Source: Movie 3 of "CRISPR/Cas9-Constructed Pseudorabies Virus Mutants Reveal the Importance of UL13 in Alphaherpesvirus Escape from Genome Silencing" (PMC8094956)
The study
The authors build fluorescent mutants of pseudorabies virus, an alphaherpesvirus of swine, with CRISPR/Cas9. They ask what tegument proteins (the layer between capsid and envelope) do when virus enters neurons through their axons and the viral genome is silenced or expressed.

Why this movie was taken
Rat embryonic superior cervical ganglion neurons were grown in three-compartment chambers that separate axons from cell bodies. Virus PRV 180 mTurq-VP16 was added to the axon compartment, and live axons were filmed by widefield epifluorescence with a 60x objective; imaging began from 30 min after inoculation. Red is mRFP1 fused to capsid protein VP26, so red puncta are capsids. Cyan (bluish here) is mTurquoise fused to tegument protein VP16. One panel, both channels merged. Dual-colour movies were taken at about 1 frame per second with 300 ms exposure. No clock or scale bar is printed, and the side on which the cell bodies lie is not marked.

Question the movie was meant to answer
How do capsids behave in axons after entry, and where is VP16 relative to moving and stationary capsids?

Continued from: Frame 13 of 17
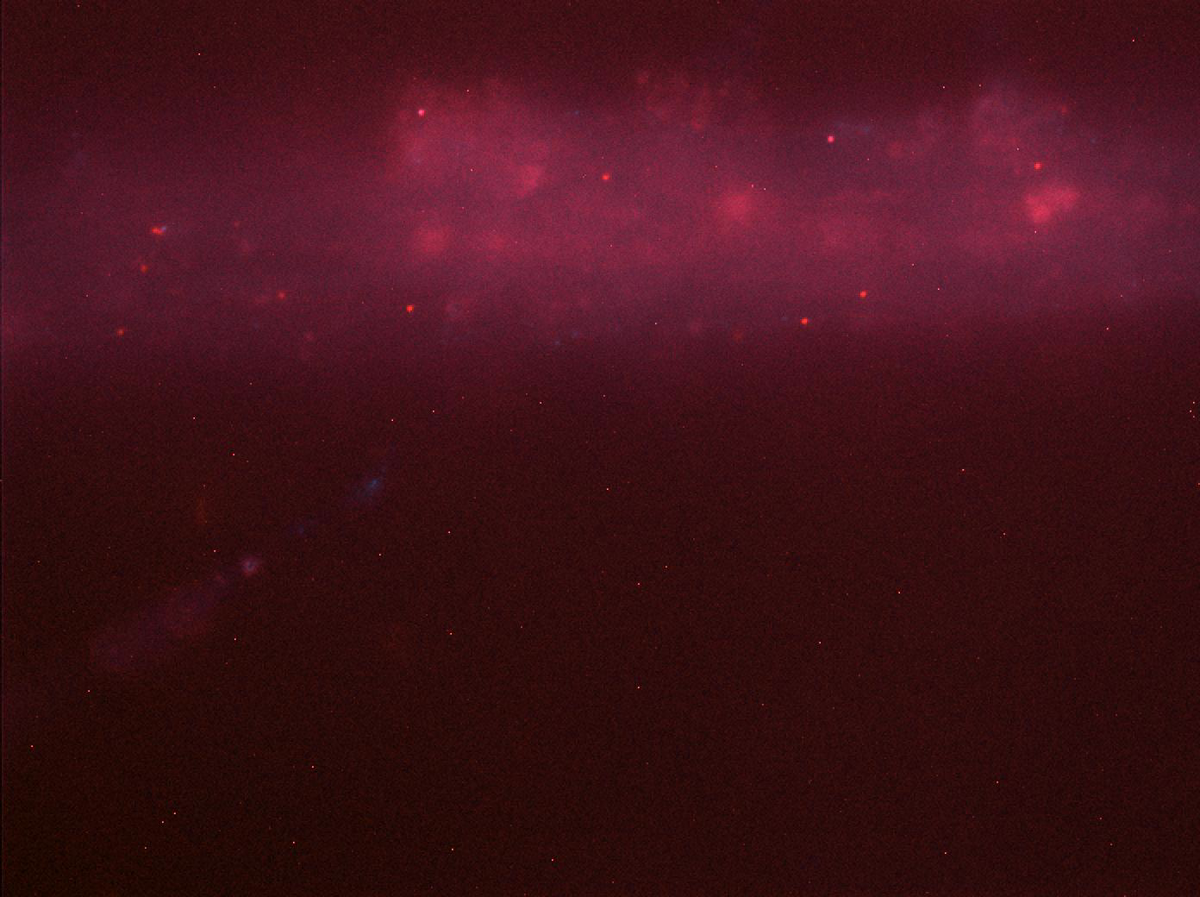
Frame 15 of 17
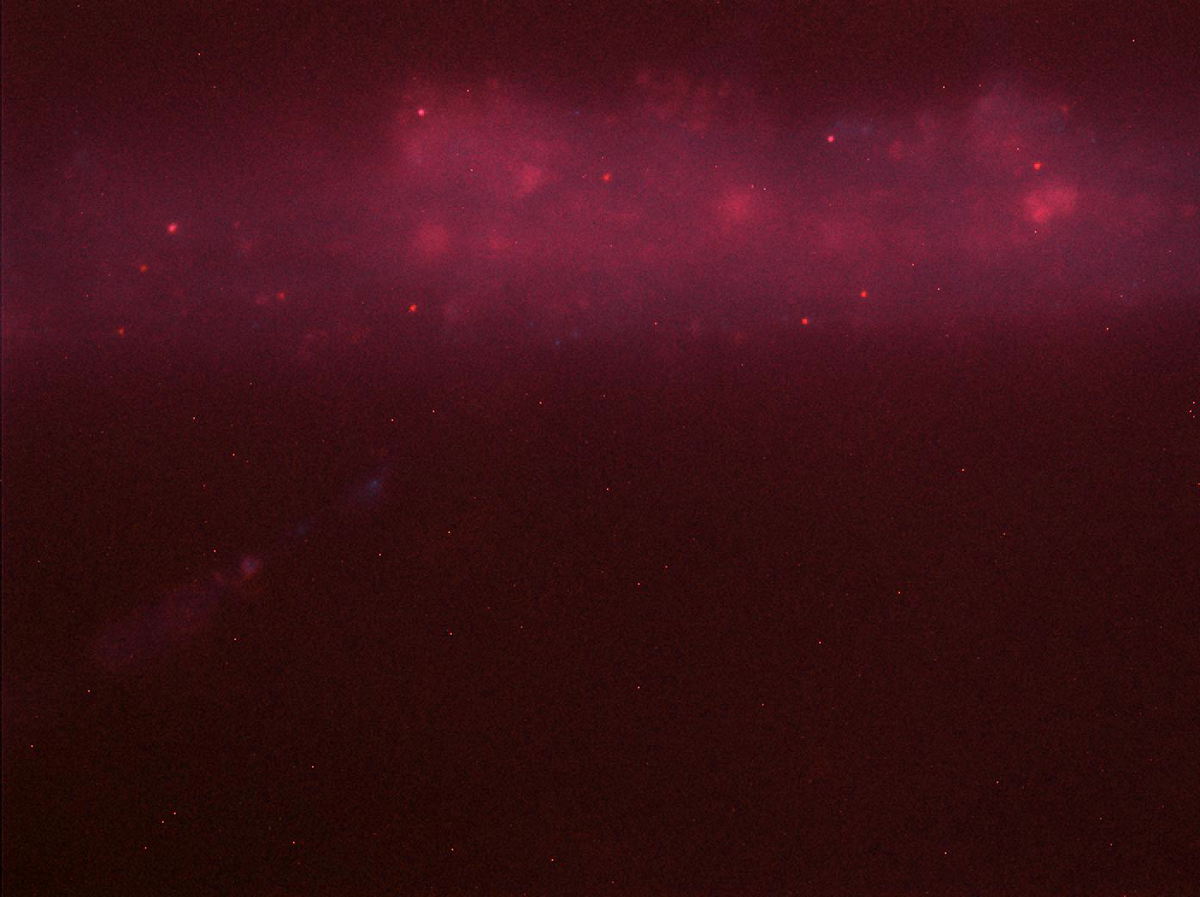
The particle carrying capsid and VP16 now goes back the way it came. In two steps without turning it returns to the stretch it occupied earlier, toward the side where VP16 stood apart at the start. VP16 draws closer and then overlaps the capsid in one compact spot, which favours one particle carrying both proteins over two adjacent ones. VP16 on the leading side would fit motion between the two exposures, and the overlap a momentary pause.

Retracing its path makes this a swing rather than directed transport. Opposing motors on one cargo could do it, probably on an endosome holding an intact virion, because in cell-free work with herpes simplex virus, capsids still covered by outer tegument such as VP16 did not bind motors [PMC2900298]. A virion on a loose surface tether or a capsid that kept VP16 cannot be excluded.

One capsid without discernible VP16, in the lower half of the bundle, holds still and then makes a small step the same way. Nearly all others stay put, including the dual-labelled particles at the upper edge and on the side process. A defocused VP26 spot approaches that process and disappears without visible attachment, probably drifting inoculum.

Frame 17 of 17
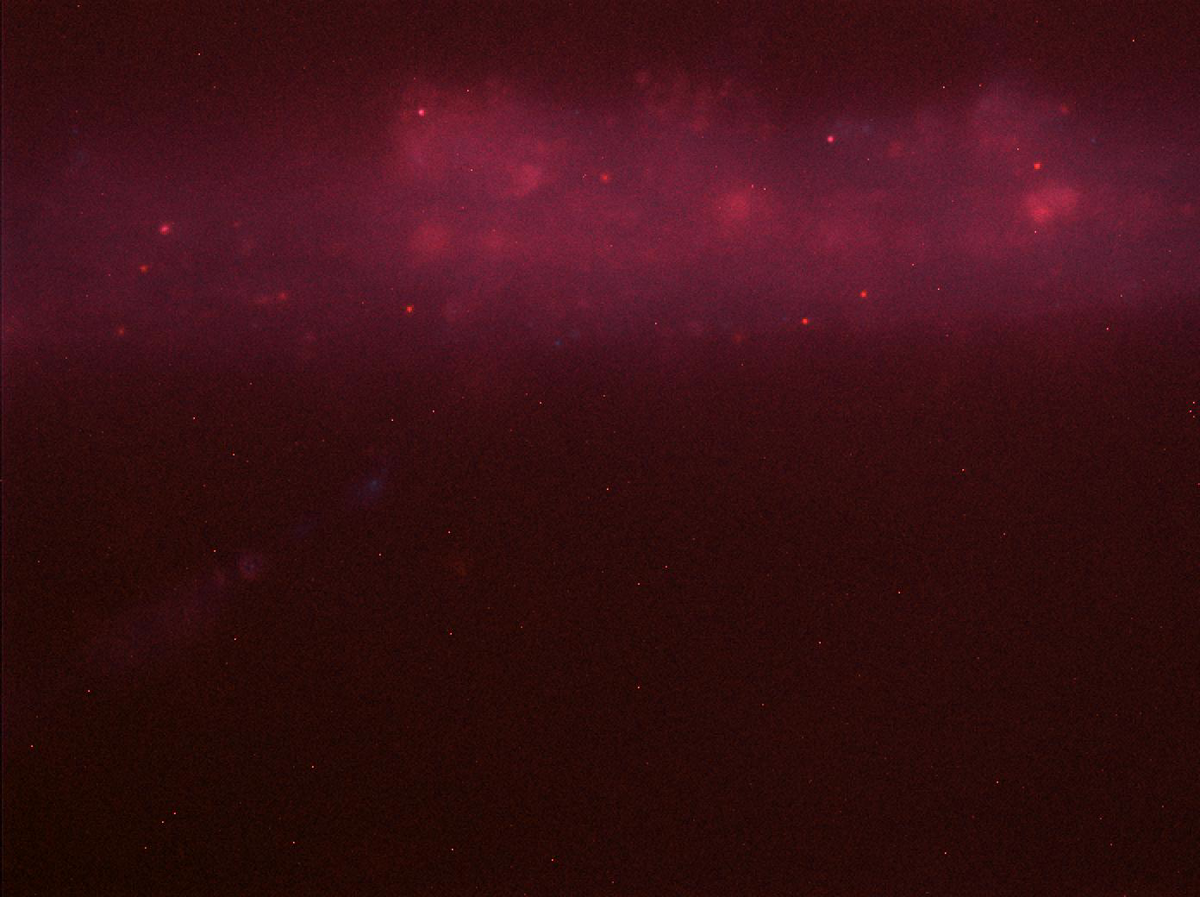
The particle carrying capsid and VP16 swings back again: it takes one long step opposite to its last move, then recovers about half that distance. It ends close to where it was at the start, so it makes no net progress. Opposing motors on one cargo or a loose tether could explain this equally well. VP16 stays with the capsid through both moves, although I cannot tell whether this is an endosomal virion, a surface virion or a capsid that kept VP16.

The capsid without discernible VP16 in the lower half of the bundle creeps slightly the same way as that long step and stalls. One mid-bundle does likewise, wavers and blurs, probably leaving focus. Nearly all others stay put, including both upper-edge dual-labelled puncta.

On the side process, the dual signal, already ring-like, widens and dims in the same place. Defocus is likeliest, because a VP16 bead further along the process blurs with it, but a fluorescent vesicle or axonal swelling could look similar, so its identity as a virion is less secure. Neither VP16 release nor entry is shown. A defocused VP26 spot appearing off the axons is probably inoculum.

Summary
Pseudorabies virus normally fuses with the axon membrane, sheds outer tegument such as VP16, and sends its capsid along microtubules to the nucleus. The movie starts at least 30 min after inoculation and spans roughly 16 s, if each frame is about 1 s.

Most capsids held their positions throughout. From frames 1 to 10 (about 0–9 s), one capsid in the lower half of the bundle made the longest run, about an eighth of the field's width. It was fastest in frames 4–6, slanted toward the bundle's edge and then nearly stopped. A mid-bundle capsid advanced about a third as far, in the same direction, with pauses and one small backward step. Another near the lower edge stepped the same way, partly reversed by frame 3, and settled.

One particle carrying VP26 and VP16 jiggled from frame 3 and swung more widely from frame 12. It covered about a seventh of the runner's path and ended close to its frame 1 position. Dynein and kinesin may drive these movements, but the unmarked cell bodies prevent assigning direction. A drop in both channels at frame 11 covers the whole field, so it is an imaging change, not biology.

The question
The movie answers this partly. Capsids in the bundle either stay still, creep, or run and stop. The two longest movers show no discernible VP16 (frames 1, 4, 10 and 13), and once the runner is in focus, from frame 9, its VP16 signal is less than about a quarter of that on the upper-edge puncta. This fits capsids travelling without most of their VP16. VP16 is seen with two nearly stationary particles at the upper edge in all frames, with the back-and-forth particle in every frame, most clearly apart in frames 9 and 13, and with a stationary particle on the side process from frame 6. Several stationary capsids also lack visible VP16, so immobility does not predict VP16. Diffuse fluorescence and fading could hide weak VP16. No entry, fusion or VP16 release is visible, and so few runs cannot establish a rule.

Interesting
1. The back-and-forth particle keeps VP16 near its capsid but returns almost to its start. It may be an endosomal virion pulled by opposing motors, or a tethered surface virion. A bare cytosolic capsid is less likely, because in cell-free work with herpes simplex virus, capsids covered by outer tegument did not bind motors [PMC2900298]. I am moderately sure of the association and unsure of the compartment. Simultaneous two-channel imaging with a labelled envelope protein, an endosome marker and a membrane-impermeant quencher would test this.

2. The VP16 channel shows beads along the side process and a fixed spot at the bundle's lower edge, without matching capsids. A fainter capsid-free spot near the far end of the bundle shifts by a small amount between frames 4 and 5 and then wavers. They could be released tegument, capsid-free particles or autofluorescence. I am unsure, since they were there from frame 1. Uninfected axons, virus without the mTurquoise tag, and a labelled envelope protein would separate these.

3. Broad, fixed patches of VP26-channel signal lie in the bundle and appear not to disperse. They could be axonal swellings, lysosomes, or defocused clusters of virions, where transport might stall. I am sure they persist, but not what they are. Confocal imaging with lysosome and microtubule markers, plus uninfected controls, would tell.

